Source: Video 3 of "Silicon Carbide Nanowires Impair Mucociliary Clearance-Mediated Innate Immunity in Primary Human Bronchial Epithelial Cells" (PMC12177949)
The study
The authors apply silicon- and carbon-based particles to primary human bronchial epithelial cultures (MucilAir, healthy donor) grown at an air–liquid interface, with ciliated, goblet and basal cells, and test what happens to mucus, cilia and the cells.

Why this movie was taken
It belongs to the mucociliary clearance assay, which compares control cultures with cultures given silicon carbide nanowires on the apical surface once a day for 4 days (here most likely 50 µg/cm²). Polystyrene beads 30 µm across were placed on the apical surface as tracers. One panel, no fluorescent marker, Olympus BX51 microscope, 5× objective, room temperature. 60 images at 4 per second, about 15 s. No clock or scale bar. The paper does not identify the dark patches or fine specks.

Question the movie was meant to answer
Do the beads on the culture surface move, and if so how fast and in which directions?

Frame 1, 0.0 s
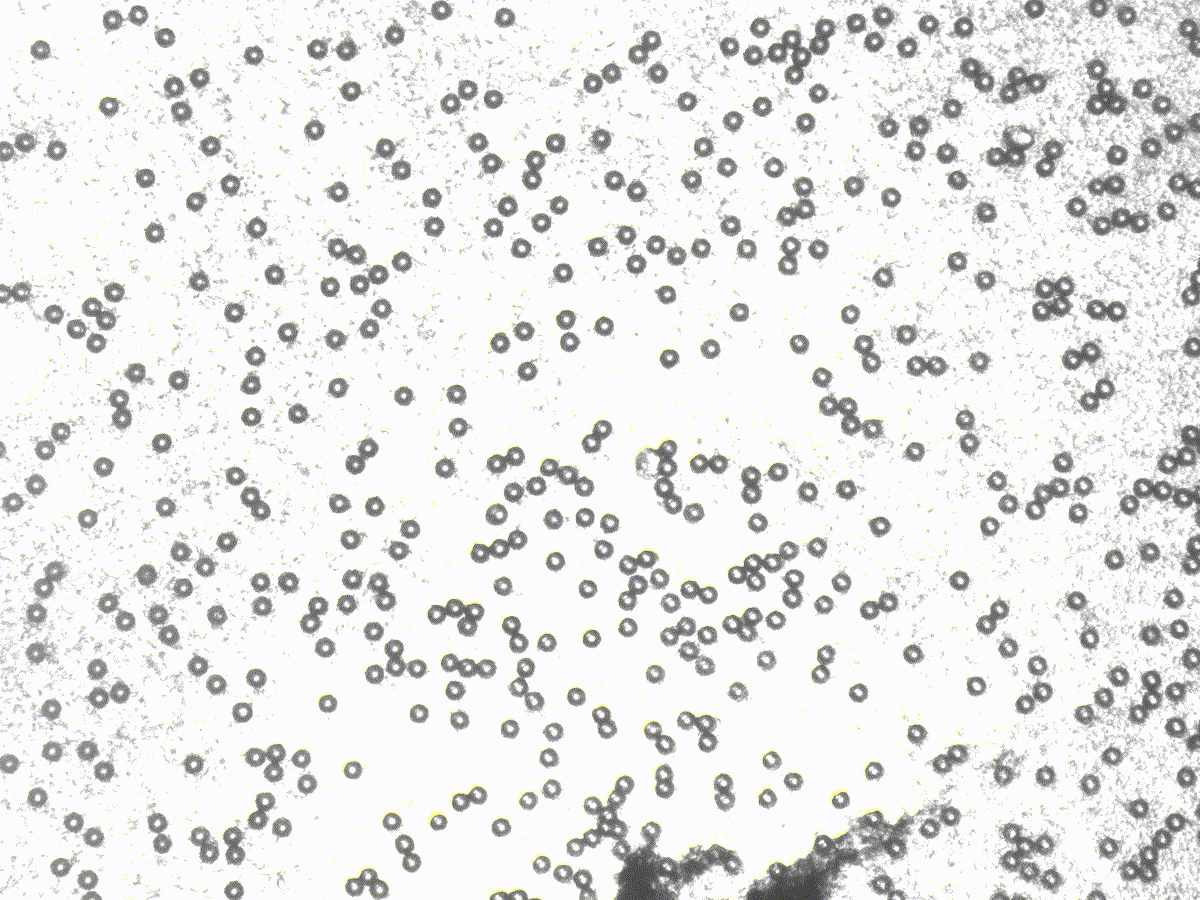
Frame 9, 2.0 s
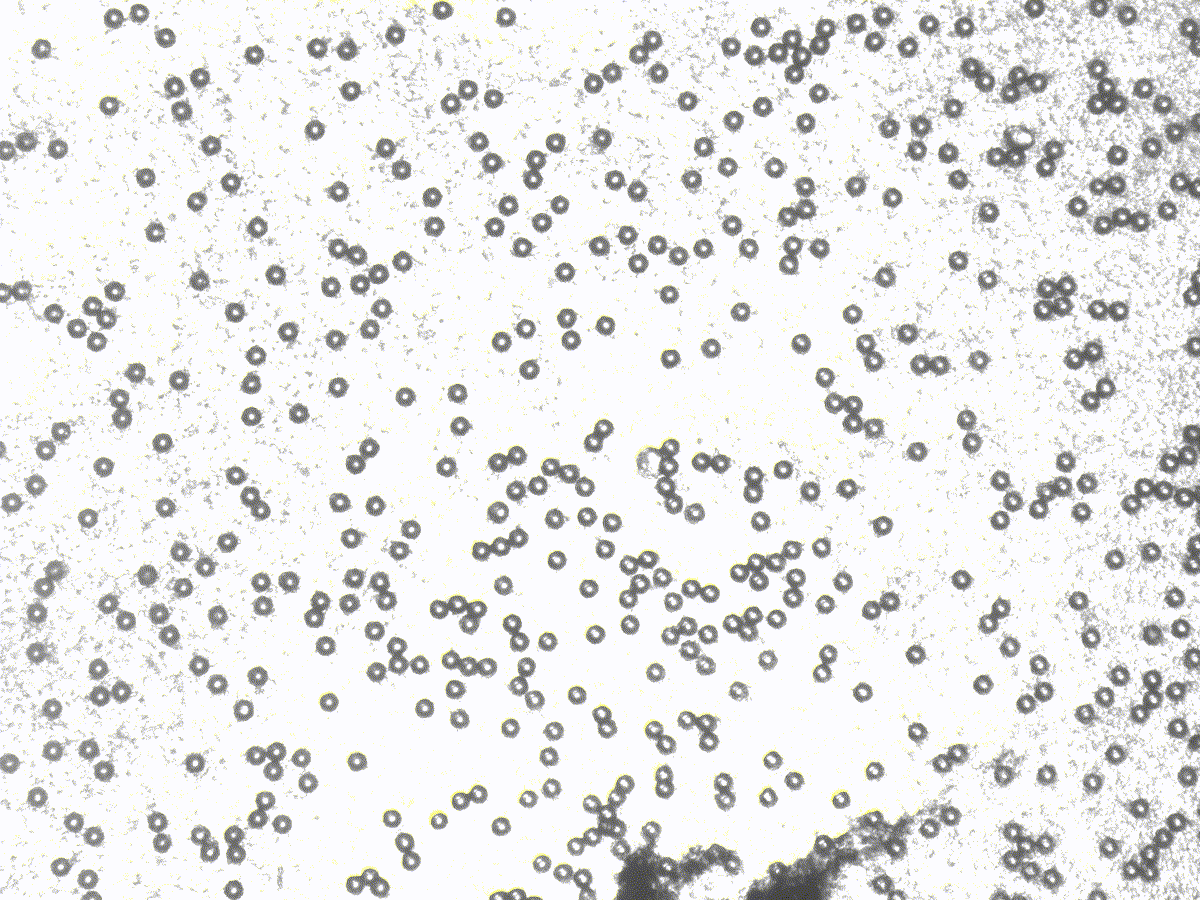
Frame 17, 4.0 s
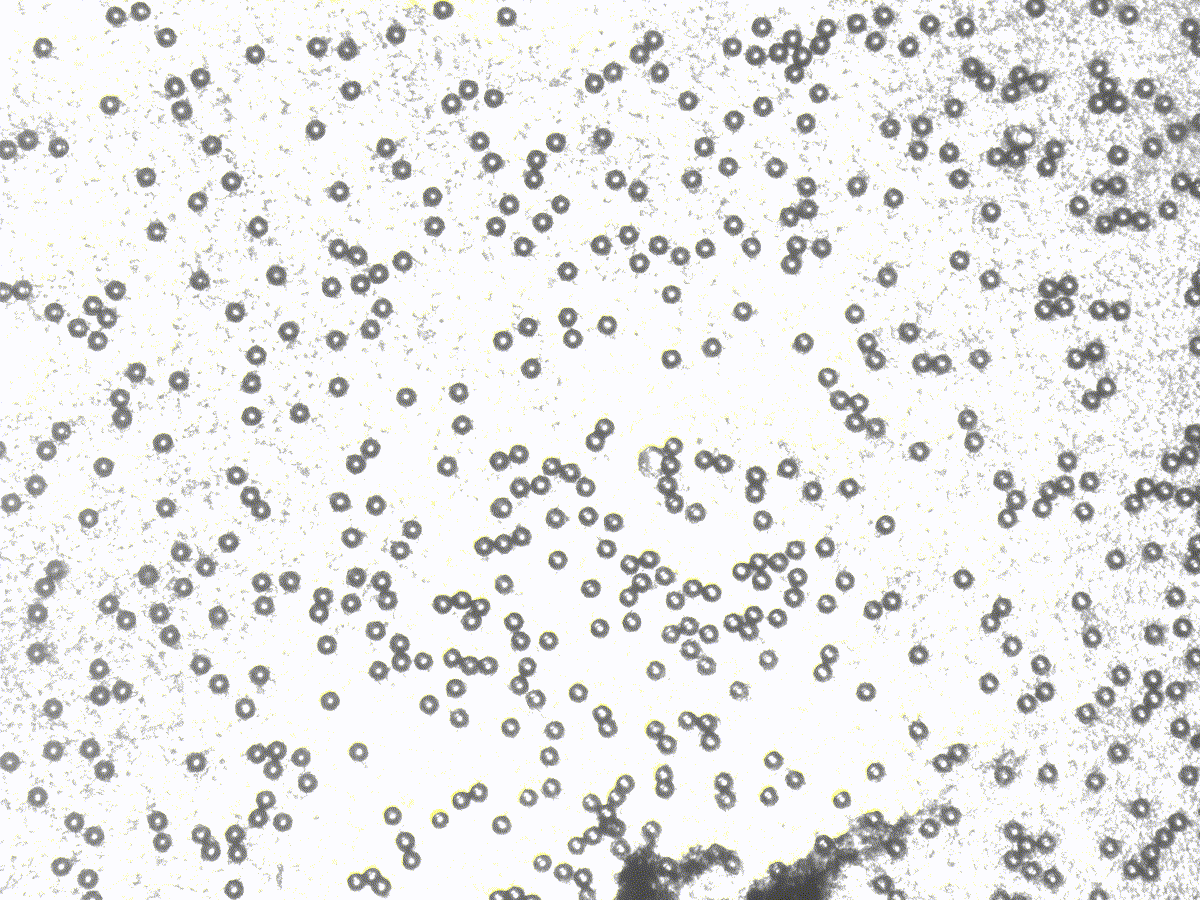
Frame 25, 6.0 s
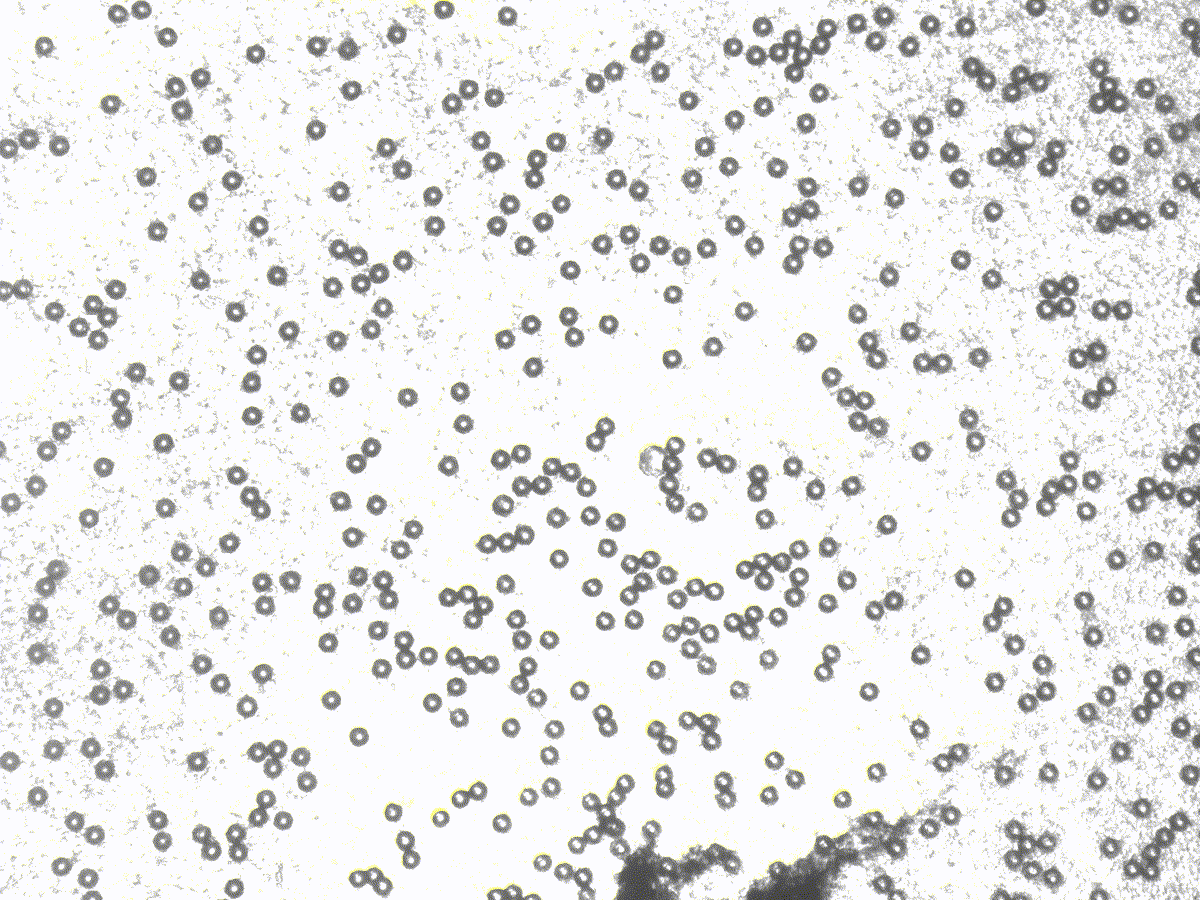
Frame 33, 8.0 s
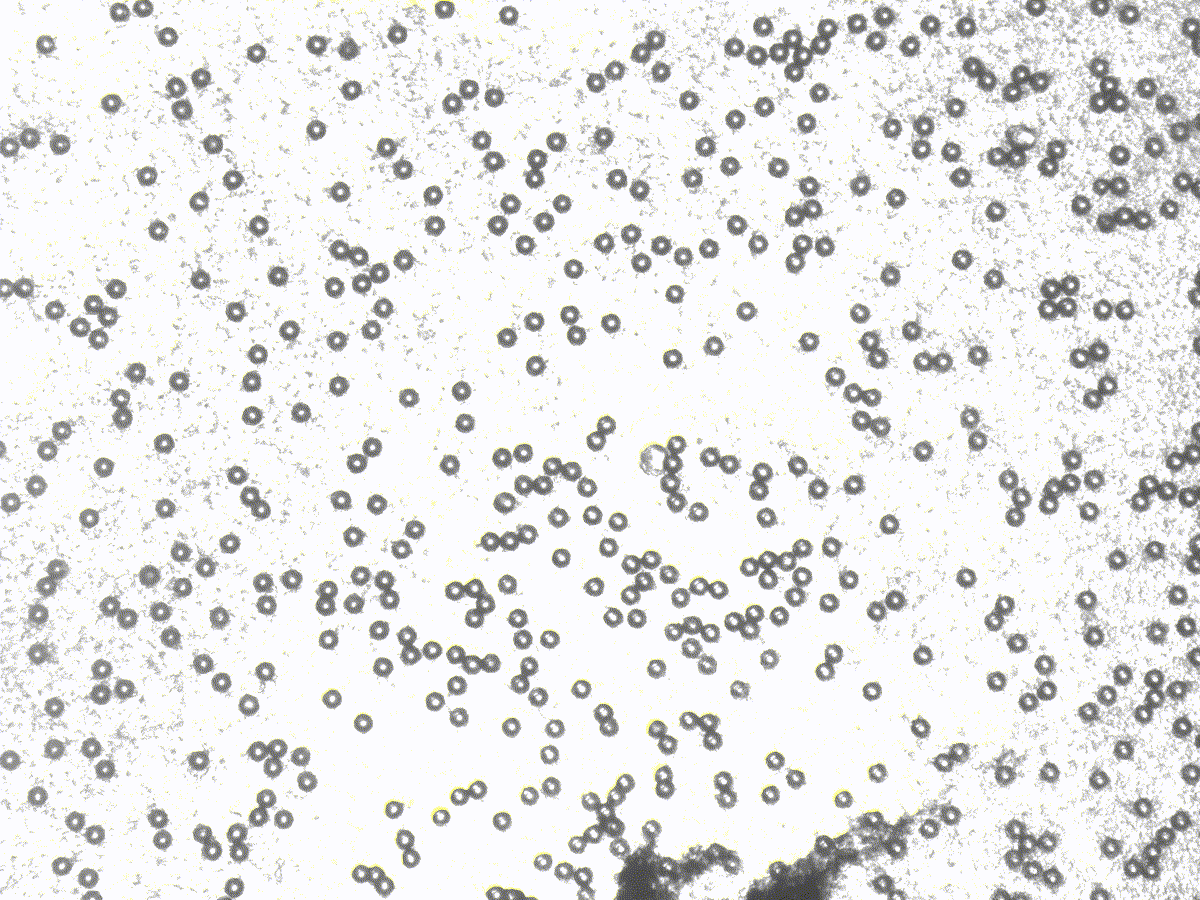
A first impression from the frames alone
Touching bead pairs slide past each other at more than twofold different speeds. Seen in frames: at the start, two touching pairs lie side by side, about one bead diameter apart. One pair travels roughly 70 µm over the movie and the other about 25-30 µm. The fast pair slides past the slow pair early on, apparently while in contact, and does not drag it along. Established: a continuous mucus gel should carry neighbouring beads together, while a disrupted or layered surface fluid can shear. Inference: the mucus here may have a slip boundary less than a bead wide. The fast pair might ride a looser upper layer while the slow pair is gripped below, or two cell groups with different beat strength might meet here. The notes give both speeds, but they do not treat the sliding contact as a test of mucus continuity. A smooth fluid velocity gradient would need to be unusually steep.

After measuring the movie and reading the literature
A fast bead pair slips past slower neighbours
On an airway culture whose clearance has nearly stopped, one touching pair of beads slides off a third bead and moves about twice as fast; it is one event, a similar parting occurs in the untreated culture, and it does not show a slip boundary in the mucus.

If one mucus gel carries beads across an airway culture, touching beads should travel together. The first reader saw one pair slide past another and proposed a slip boundary less than a bead wide.

The sliding is real, but it is one event. Of 81 near-contact pairs, only this one both differs more than twofold in speed and parts. The fast beads travelled 82 and 73 µm, the slow ones 34 and 26 µm. The leading fast bead touched one slow bead for about four seconds, rolled round it, and left; the slow bead was not visibly dragged. The slow beads did not touch each other at first. Tracks are unbroken and specks show no drift.

The measurements do not support a slip boundary. Slow beads lie on both sides of the fast pair and ahead of it. In the untreated control one of 35 near-contact pairs also comes apart, so parting is not special to treatment. A second candidate in this movie proved to be a turning cluster. The speed difference, 0.09 per second, is high for this movie but below the control's median neighbour difference.

The cause stays open. By the end the fast beads overlap in projection, and their radii are normal, so one probably sits higher. That favours differences in grip or height, my leading guess at about 40%. The general test went against it: different beads crossing the same spot differ in speed by a median factor of 1.20, no more than one bead differs from itself over the same lag, 1.25, and only 4 of 18 crossings exceed twofold. Most beads thus keep the speed of the place, which favours local cilia drive, about 35%; the paper's micrographs show patchy cilia loss at a lower dose. No slow bead crosses the fast pair's own path. Cilia, mucus and depth were not imaged here.

Neighbours do share motion less well in this movie than in the control (R2 0.49 against 0.77 at matched displacement, control range 0.39-0.81). With one movie per condition this cannot be credited to nanowires.

The paper reports mean velocities only (Fig. 4e, Fig. S4); Figs. 7 and S3 do not address slip. Its bars match this file to the highest dose. Unequal motion over patchy cilia is known in human cultures, and large particles that wait for capture are known in pig trachea. What remains is one documented contact slide, with no new principle.

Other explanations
1. Local patch or strip of stronger cilia drive under the path (about 35%). For: in the crossing test most beads keep the speed of the place (14 of 18 ratios under 2); the paper's SEM shows patchy cilia loss, at 10 µg/cm²; F1 speeds up mid-path, 4.7 to 6.6 then 5.1 µm/s. Against: needs a strip about 80 µm long and under about 80 µm wide. Cilia were not imaged in this movie: untested.

2. Slip surface in the mucus less than a bead wide, as first proposed (about 10%). For: sliding in contact with little drag on the slow bead. Against: slow beads on both sides, 1 of 81 pairs parts, a parting also occurs in the control (1 of 35), and the visible specks do not move. Mucus is not visible, so it is not excluded.

3. Ordinary fluid shear alone (about 10%). The pair's difference, about 0.09 per s, is below the control's median neighbour difference (0.105 per s, from four-frame windows that include tracking noise and rotation), but above this movie's 99th centile (0.065 per s). So not unusually steep in absolute terms, steep for this movie.

4. Capillary attraction or mechanical pushing between beads (about 5%). F1 closes on F2, but F2 leaves S1.

5. Drift, splice or identity swap (under 1%): checks.

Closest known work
Nearest: PMC5799192 (passages opened): in human ALI cultures 1 µm beads stay still where ciliated cells are missing and move elsewhere; domains from 10 µm. Same: neighbouring tracers move unequally over a patchy ciliated surface. Differs: mucus washed off, no toxicant, no touching beads.

PMC13345036 (passages opened): uncaptured 102 µm particles stay static until a strand takes them. Same: large tracers differ one by one with attachment. Differs: pig trachea, slow imaging.

PMC5596833 (passages opened): mucus bundles move slower than and separately from surface liquid, 0.3 against about 1 mm/min. Same: two speeds side by side. Differs: glands, 40 nm beads.

Source PMC12177949 (opened): averages only. Seen in searches, not opened: PMC9060506, PMC5510807, PMC5845650.

Left as new: one frame-by-frame record of a bead rolling off a touching bead at twice its speed in a nearly stalled human culture. No new principle.

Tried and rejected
Bead-specific speed as a general rule: not supported by the crossing test (median 1.20 against 1.25 within-bead; 4 of 18 over twofold). My first report quoted only the crossings in its favour.

Second slipping pair 444/430: withdrawn, it is cluster rotation.

Absence in control: withdrawn, one control pair parts.

Drift, with positive control; repeated or spliced frames: none. Ring radius and darkness as height readout: no correlation with speed (rho 0.01, -0.05). Small beads as cause of the overlap: rejected. Excess of overlapping pairs in the treated movie: not found, 11-15 of about 465 beads against 12-18 of about 350 in control. Speck motion in the other movies: unusable in other2 (r 0.02).

